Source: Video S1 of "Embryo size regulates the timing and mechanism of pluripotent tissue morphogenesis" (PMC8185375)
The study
The authors use double-sized mouse embryos and mouse embryonic stem cell (ESC) aggregates of different sizes, as a model of the epiblast, to ask whether cell number affects how and when a central cavity (lumen) forms.

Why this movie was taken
It is one of three live recordings, of a small, a medium and a large aggregate; this one is the small aggregate. ESCs were clustered in non-adherent dishes in naive pluripotency medium (2iLIF), then plated in 3D Matrigel, a source of basement membrane, without the naive factors. Cells carry induced GFP-tagged PODOCALYXIN (GFP-PODXL, a luminal protein), shown in grey or white; the grey cell outlines look like an overlaid transmitted-light image. SYTOX in the medium marks dead cells (green). Single panel. The printed clock gives hours after removal of naive factors, 24 to 92, apparently one frame per hour (caption: 24 to 96 h). Scale bar 50 µm.

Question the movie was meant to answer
In an aggregate of this size, does a lumen form, when and where does PODOCALYXIN accumulate, and does cell death occur, where and when?

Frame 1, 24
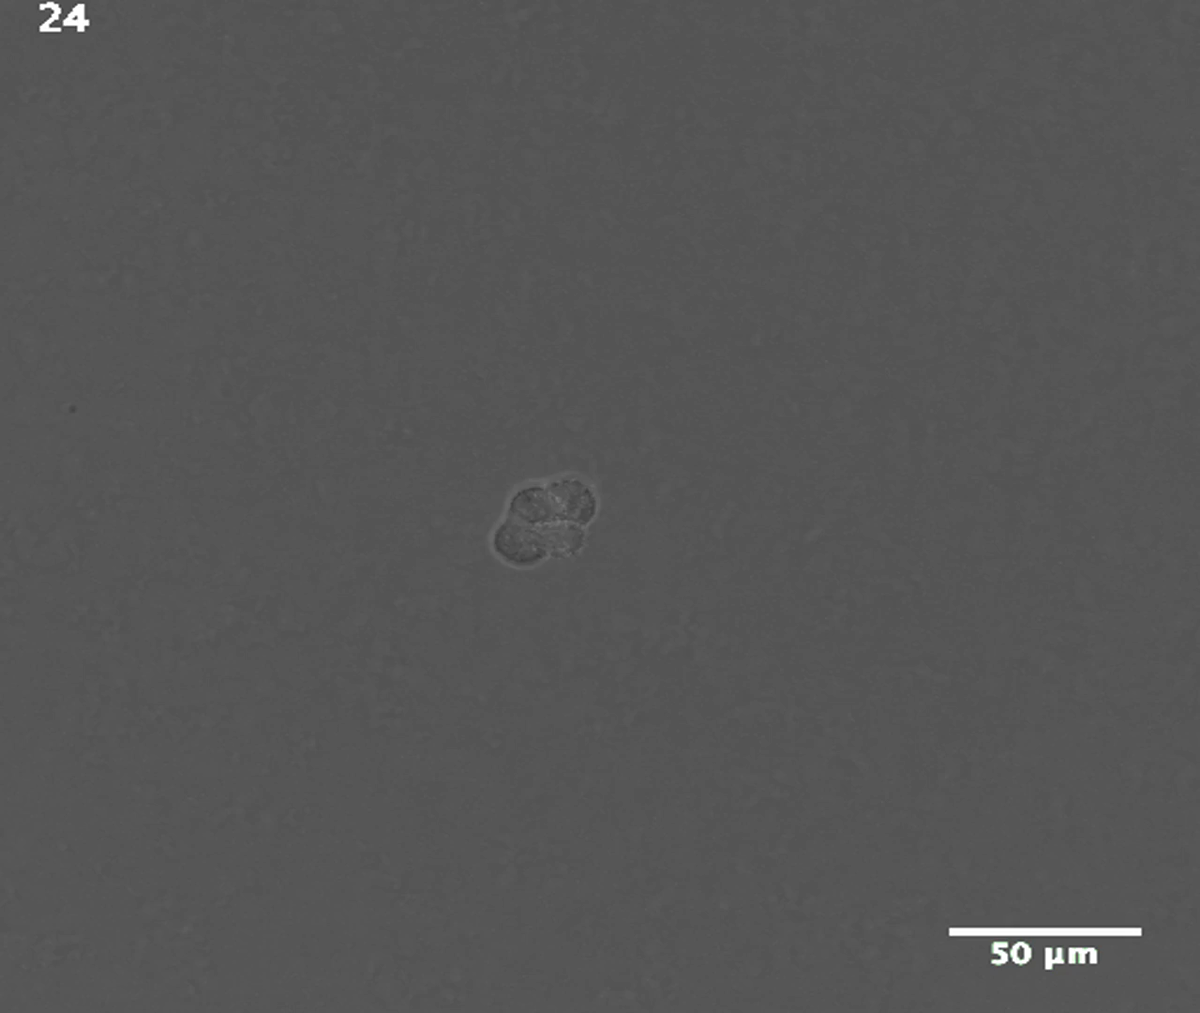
Mouse ESCs stand in here for the epiblast, the embryonic tissue that turns from a solid ball of cells into an epithelium around a fluid-filled cavity. Two conditions drive that change: loss of the naive factors lets the cells leave naive pluripotency, and Matrigel's laminin-rich basement membrane signals through integrins to mark the outer surface as basal. In small ESC clusters in other work, the apical sides then meet at the centre, where vesicles deliver PODOCALYXIN; its negatively charged, sialic acid-rich coat is thought to push facing membranes apart, opening a lumen without cell death. Larger aggregates contain inner cells without matrix contact, so size could change when or how the cavity opens. GFP-PODXL follows the luminal route, and SYTOX reports any cells whose membranes have failed.

At 24 h the aggregate is about four visible cells, under 30 µm across, each with a broad outer surface exposed to matrix, so all could receive the basal cue directly. The cells bulge as separate lobes, suggesting they are not yet drawn into a compact epithelium. Faint bright flecks along their contacts could be early PODXL or merely refractile membrane. No cavity or concentrated PODXL is visible, and no cell takes up SYTOX.

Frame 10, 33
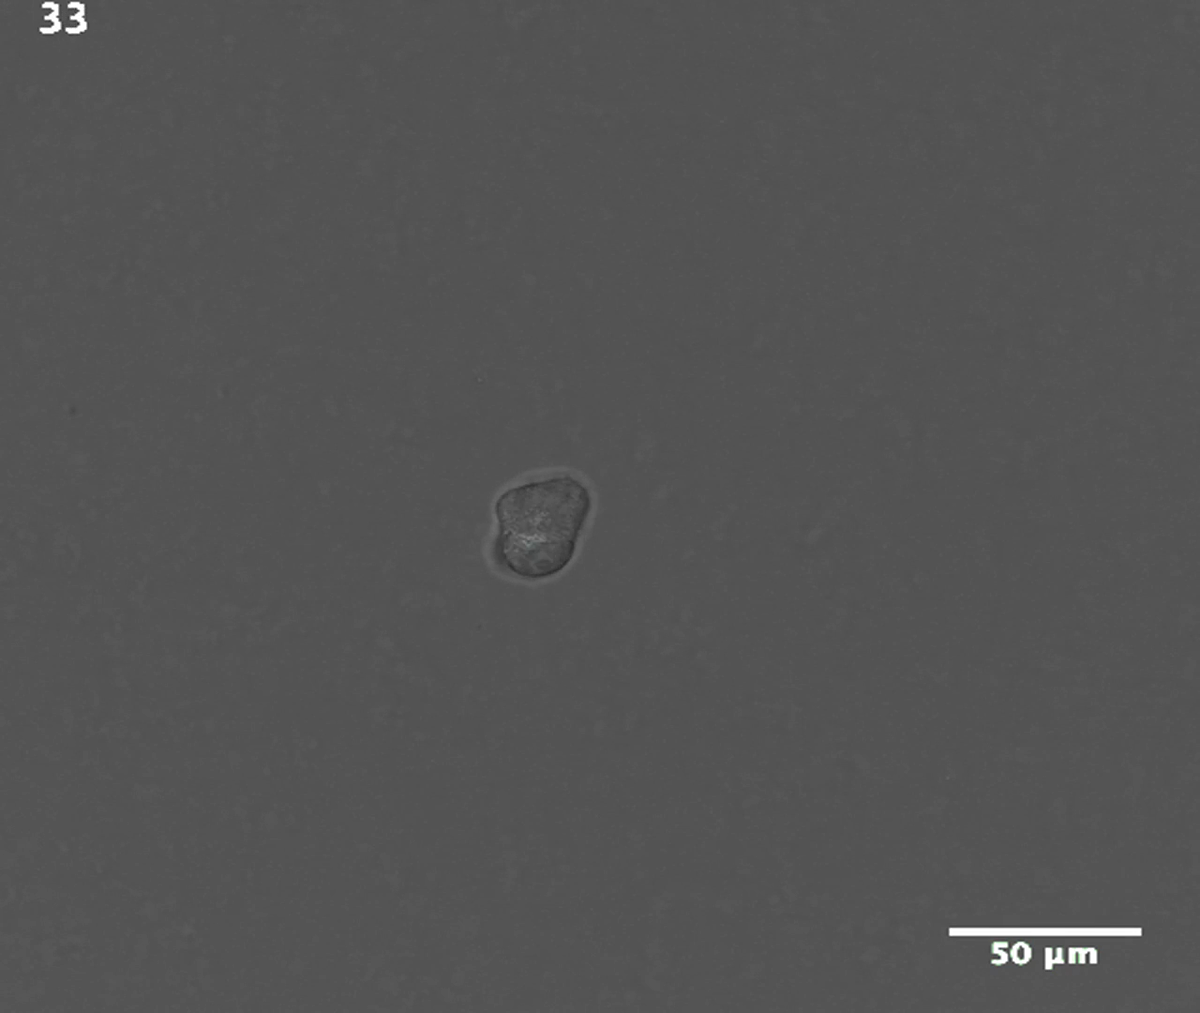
The cells draw together and probably make a first, short-lived attempt at a shared apical site. GFP-PODXL flashes at 25 h where the cells meet, about 1 µm from the cluster's centre, dims at 26 to 27 h, returns just as strongly at 28 h and is barely visible at 30 and 33 h. In other mouse ESC clusters in Matrigel, an apical membrane initiation site with PODXL just beneath it forms at 24 to 36 h (PMC9753465), so vesicles may be gathering under the central contact and dispersing again. The site or the cluster could also turn out of focus; refractile membrane is less likely for a signal this bright and this central.

Compaction is equally unsettled. The lobes merge behind a smooth outline by 26 to 28 h, but clefts return at 29 to 31 h, when three lobes are distinct, and one rounded end still stands apart at 33 h. E-cadherin adhesion and cortical tension probably pull the cells together, while cells rounding to divide, or rotation of the cluster, could reopen the clefts; no division is resolved. The long axis stays near 25 µm, but the outlined area rises by roughly a third from 25 to 33 h, so some growth is likely, although a blurred lobe below the plane adds to it. No cell takes up SYTOX.

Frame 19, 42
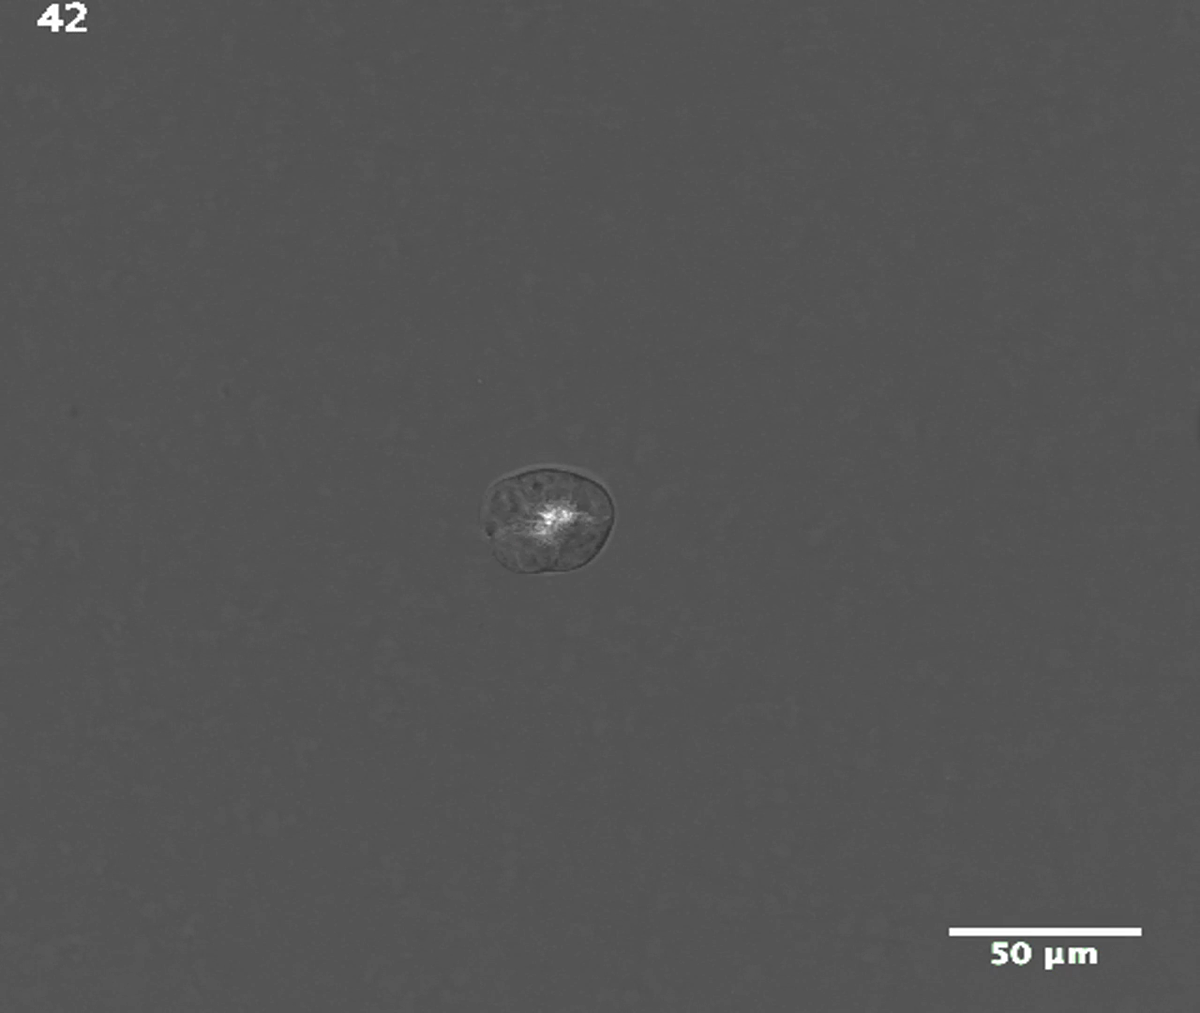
The cells are now polarising around a shared centre: GFP-PODXL builds up where their inner ends meet, marking a probable apical site. The signal is off-centre at 34 h and lies in two patches at 35 h, converges as streaks by 36 h and forms a central star at 38 h. It is most compact at 40 h and spreads along an internal contact by 42 h, yet stays central. Unlike the brief flashes at 25 and 28 h, it now persists for about seven hours. In other mouse ESC clusters PODXL fuses with the apical membrane at 36 to 48 h, before a lumen opens (PMC9753465), which matches this timing. The streaks may be vesicles or contacts leading inward, as expected of a rosette of wedge-shaped cells, in which Rab11 vesicles probably carry PODXL away from the matrix-facing surface.

The outline rounds up by 34 h, and the cluster then grows to about 34 by 28 µm, probably through growth and division, although no division is resolved. No clear cavity separates the PODXL-rich membranes, so apical assembly precedes visible opening; a narrow slit could be missed. No cell takes up SYTOX, so polarity arises without detectable death.

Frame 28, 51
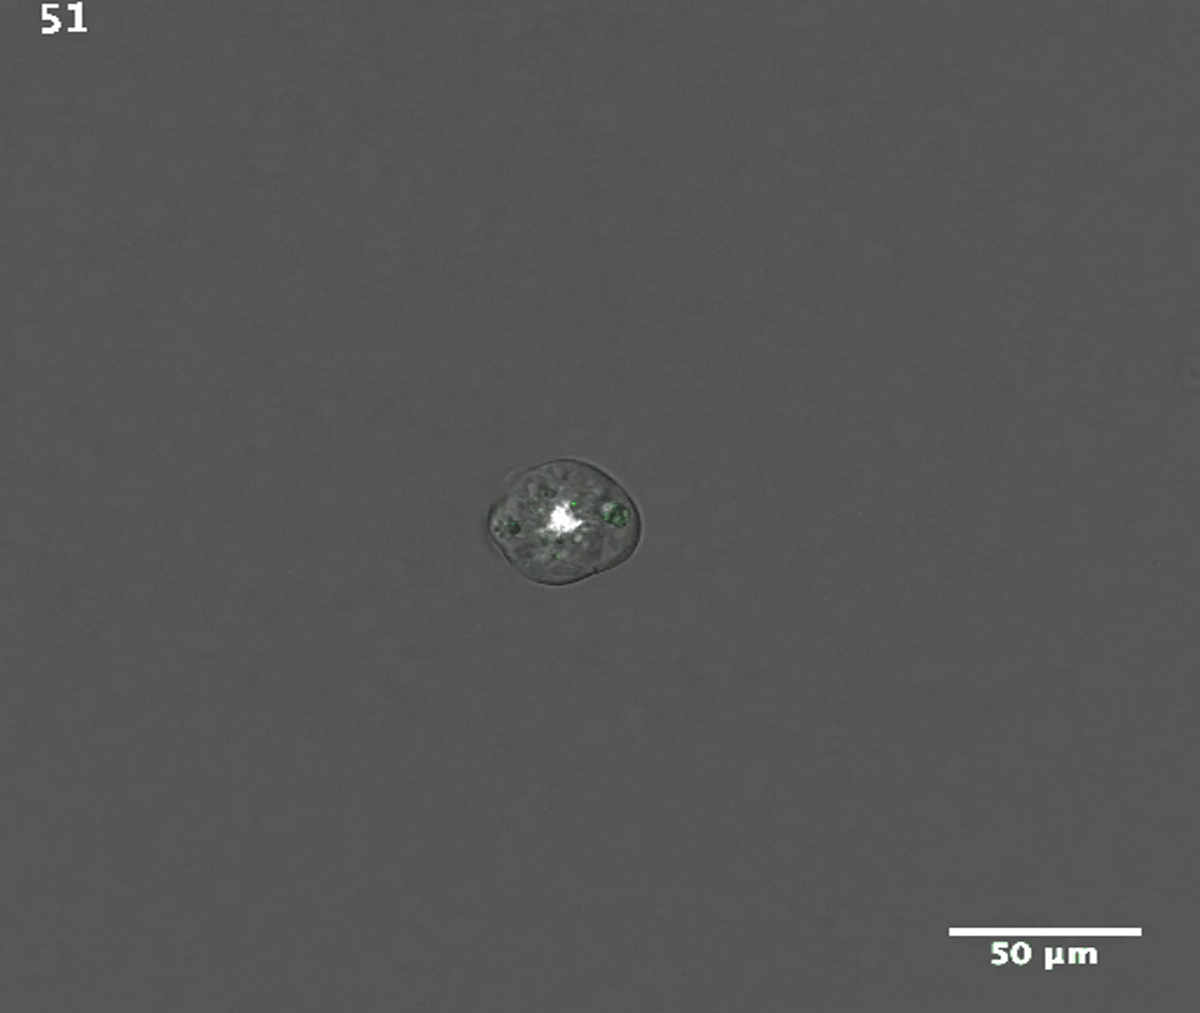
The cells are consolidating a single apical site, while the first possible sign of death appears away from it. GFP-PODXL shrinks to a compact patch by 44 h, nearly disappears at 45 h, returns as small spots at 46 h, and by 51 h forms its brightest, broadest central star so far. Recovery in the same place within hours suggests the 45 h loss was a focus shift or rotation, though dividing cells briefly withdrawing apical membrane is possible. Continued vesicle delivery probably enlarges the apical membrane, but no clear cavity is visible; the intense signal could hide a narrow slit.

Weak, granular SYTOX signal appears near the outer edge by 50 h and in small bodies at opposite ends by 51 h, with a few specks nearer the centre. These look more like apoptotic fragments, perhaps engulfed by neighbours, than whole dead nuclei; autofluorescent granules remain possible. Because PODXL had gathered centrally hours earlier, death is unlikely to have created this site. The aggregate has grown to about 40 by 33 µm, so any loss is outweighed by growth.

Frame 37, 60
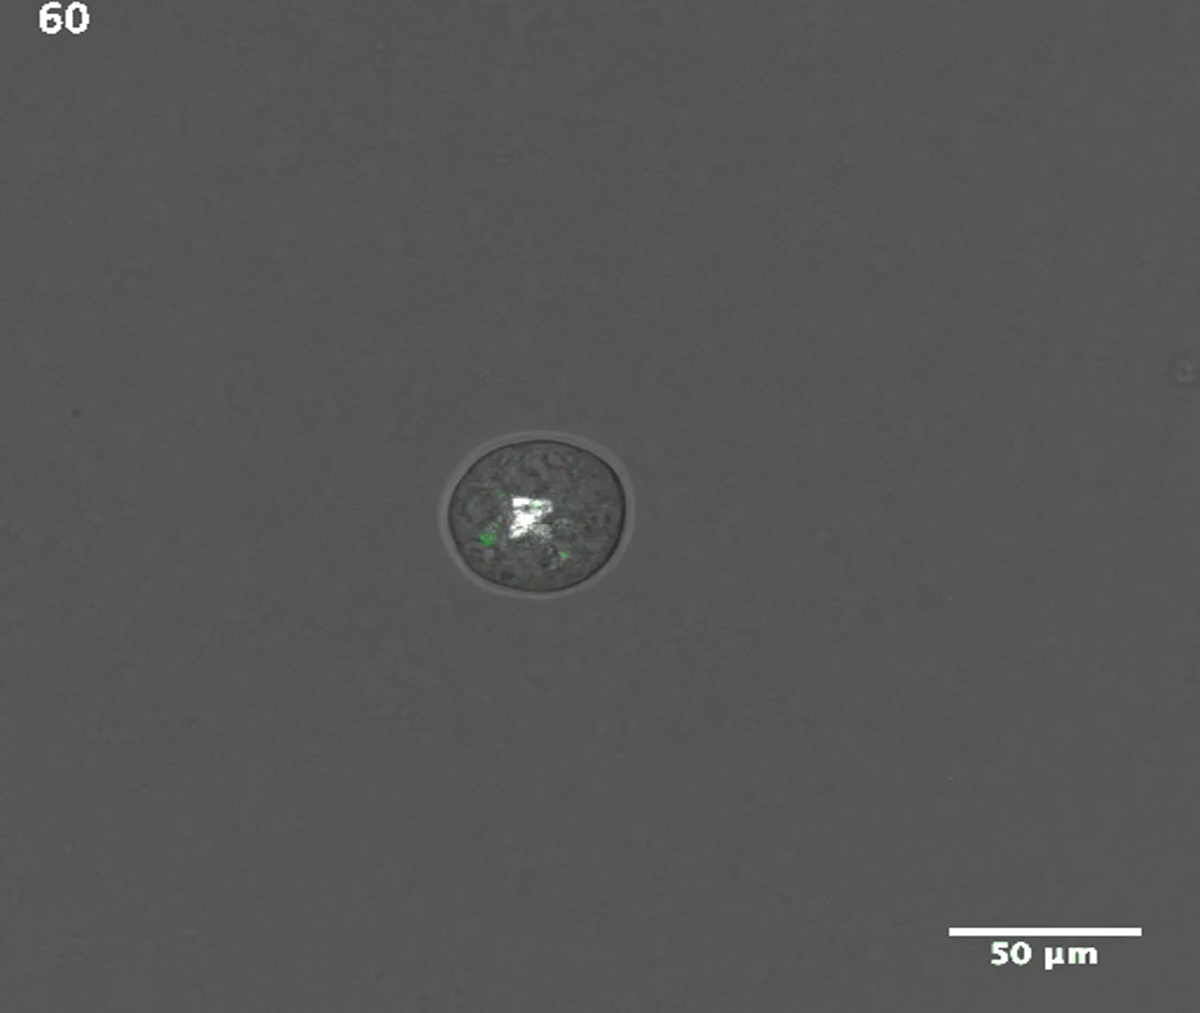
The cells keep returning PODXL to one apical site, and late in the interval they enlarge or remodel it. GFP-PODXL is a compact central patch at 52 to 54 h, all but vanishes at 55 h, and is back at full strength by 56 h. The tissue is longer and notched at 55 h, as if cells were rounding to divide or the aggregate had turned, so this resembles the one-hour loss at 45 h rather than a loss of polarity. At 60 h PODXL spreads over about 11 µm as bright bands separated by darker gaps. Those gaps could be narrow slits between PODXL-coated membranes, or several apical faces seen at an angle; a shift in focus makes opening uncertain, and no clear cavity is visible.

The aggregate is a smooth oval again by 56 h and reaches about 45 by 39 µm, so growth continues.

Some dead material now lies close to the apical site. SYTOX marks clumps toward the periphery at 52 to 53 h, then specks beside the PODXL patch at 54 h. At 55 h it marks a streak and a round body about 4 to 7 µm from the centre. It is mostly small specks afterwards, one about 3 µm from the centre at 59 to 60 h, with another clump near the edge at 60 h. Neighbours may be carrying engulfed fragments, or dying cells may be releasing them inward. The amounts are small and the PODXL site is many hours older, so death probably did not create it, but death near the centre is no longer absent.

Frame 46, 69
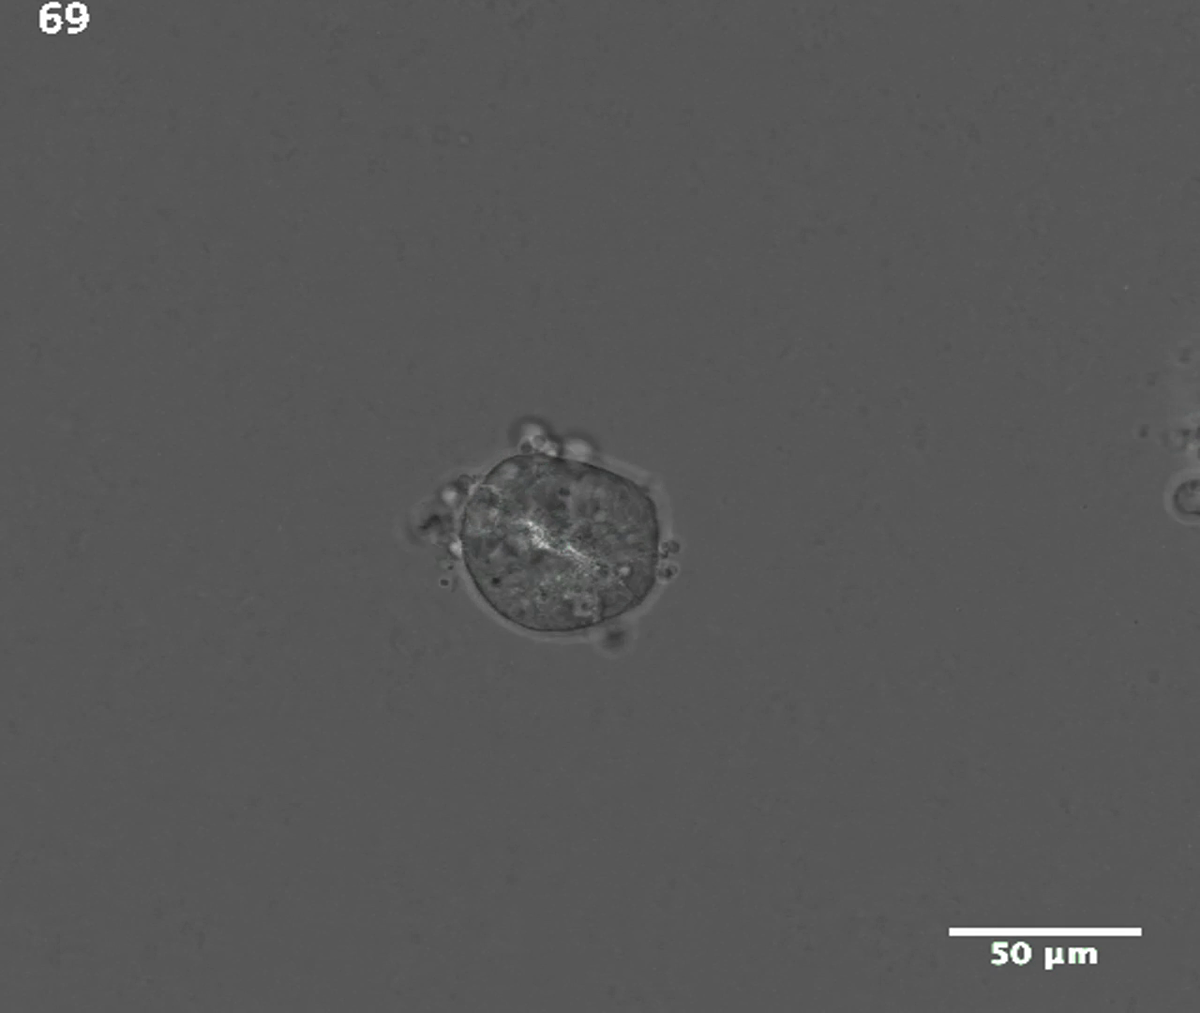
The cells reshape their apical site from a compact patch into an elongated seam, while the aggregate's outer surface becomes disrupted. GFP-PODXL is still banded at 61 to 62 h and contracts by 63 to 64 h. At 65 h it drops sharply to a thin streak, just as the aggregate becomes lobed, and it stays weak and dispersed through 67 h. Cells may be rounding and dividing, rearranging, or turning the site out of focus. By 68 h PODXL lines an oblique central streak with a thin darker gap, a possible slit-like lumen. At 69 h the streak is dimmer but spans roughly 20 to 25 µm, consistent with apical membranes meeting along a line.

Several smooth bulges stand out from the surface at 66 to 67 h, followed by rounded bodies outside the aggregate at 68 and 69 h, which suggests blebbing or shedding of cells or fragments. They lack clear SYTOX signal, so their membranes may be intact or they may contain little DNA. Inside, small SYTOX spots overlap or touch the PODXL patch at 61 to 64 h, so a little dead material may already be at the apical site. Three bodies lie mostly away from the streak at 68 h, and signal is barely detectable at 69 h. The remaining tissue rounds up again at about 52 by 46 µm, so it survives the disturbance. Death near the centre is slight and does not clear an evident space there.

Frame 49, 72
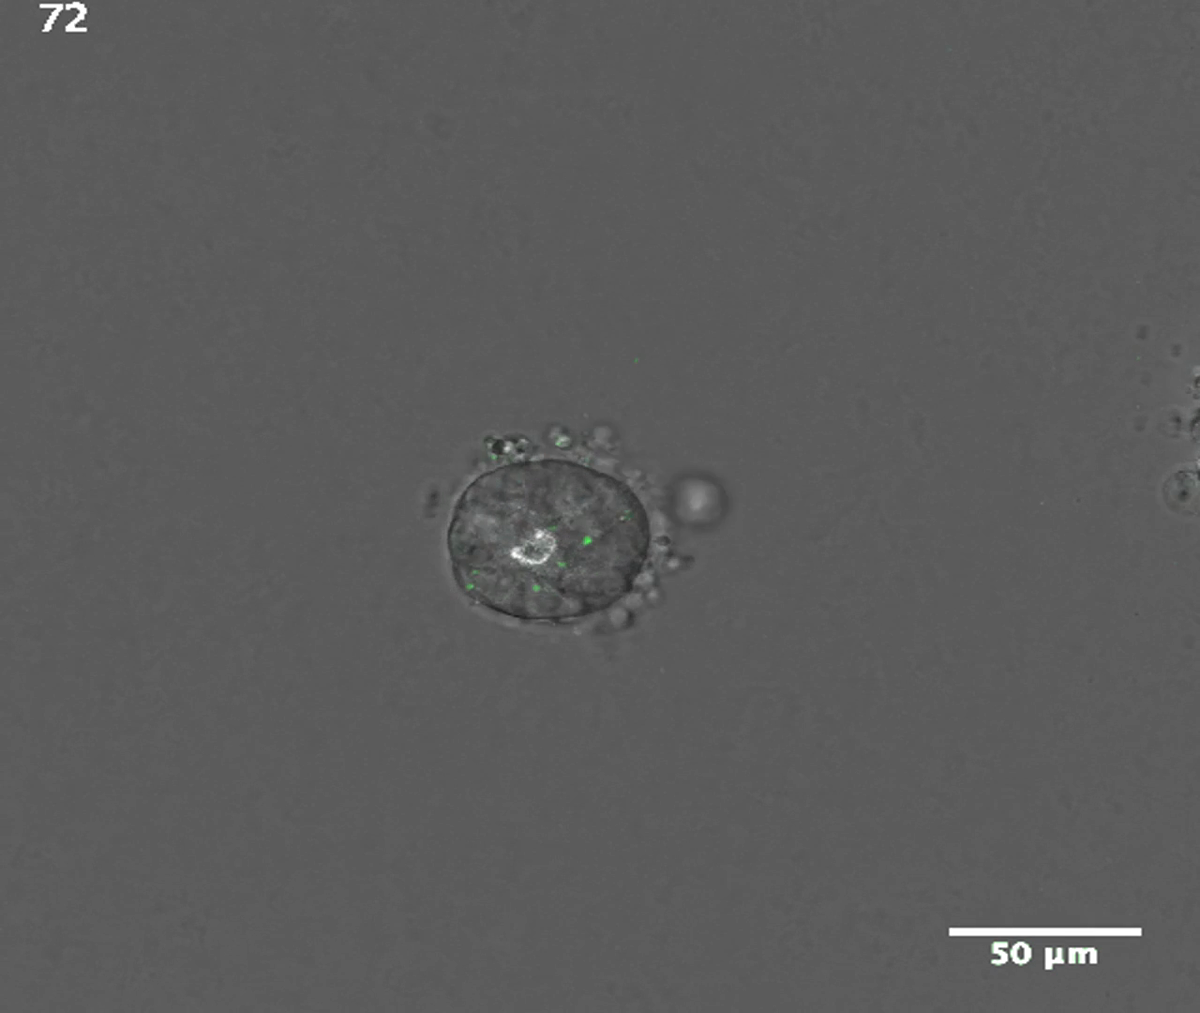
The cells now show the best evidence so far for an opening lumen: at 72 h GFP-PODXL forms a near-complete ring around a dimmer interior, as expected when PODXL-coated apical membranes begin to separate around fluid. The seam shortens from about 20 µm at 69 h to about 13 µm at 71 h, then becomes a ring about 11 µm across. The slit may be rounding up as repulsion between coats and fluid entry part its walls, but rotation could also turn an existing slit into view end-on. The interior is still brighter than the surrounding cytoplasm, so membrane or vesicles may fill or overlie it, and the ring appears in only one frame.

SYTOX is faint and granular at 70 to 71 h, then marks several distinct small spots by 72 h. The spots lie between the ring and the outer edge rather than filling the ring, so this section gives no sign of dead cells clearing the space. The whole field also brightens at 72 h, so more SYTOX need not mean more death. A few bodies outside the aggregate are faintly SYTOX-positive by 71 to 72 h, so at least part of the shed material is dying. The tissue keeps a smooth outline, about 52 by 42 µm.

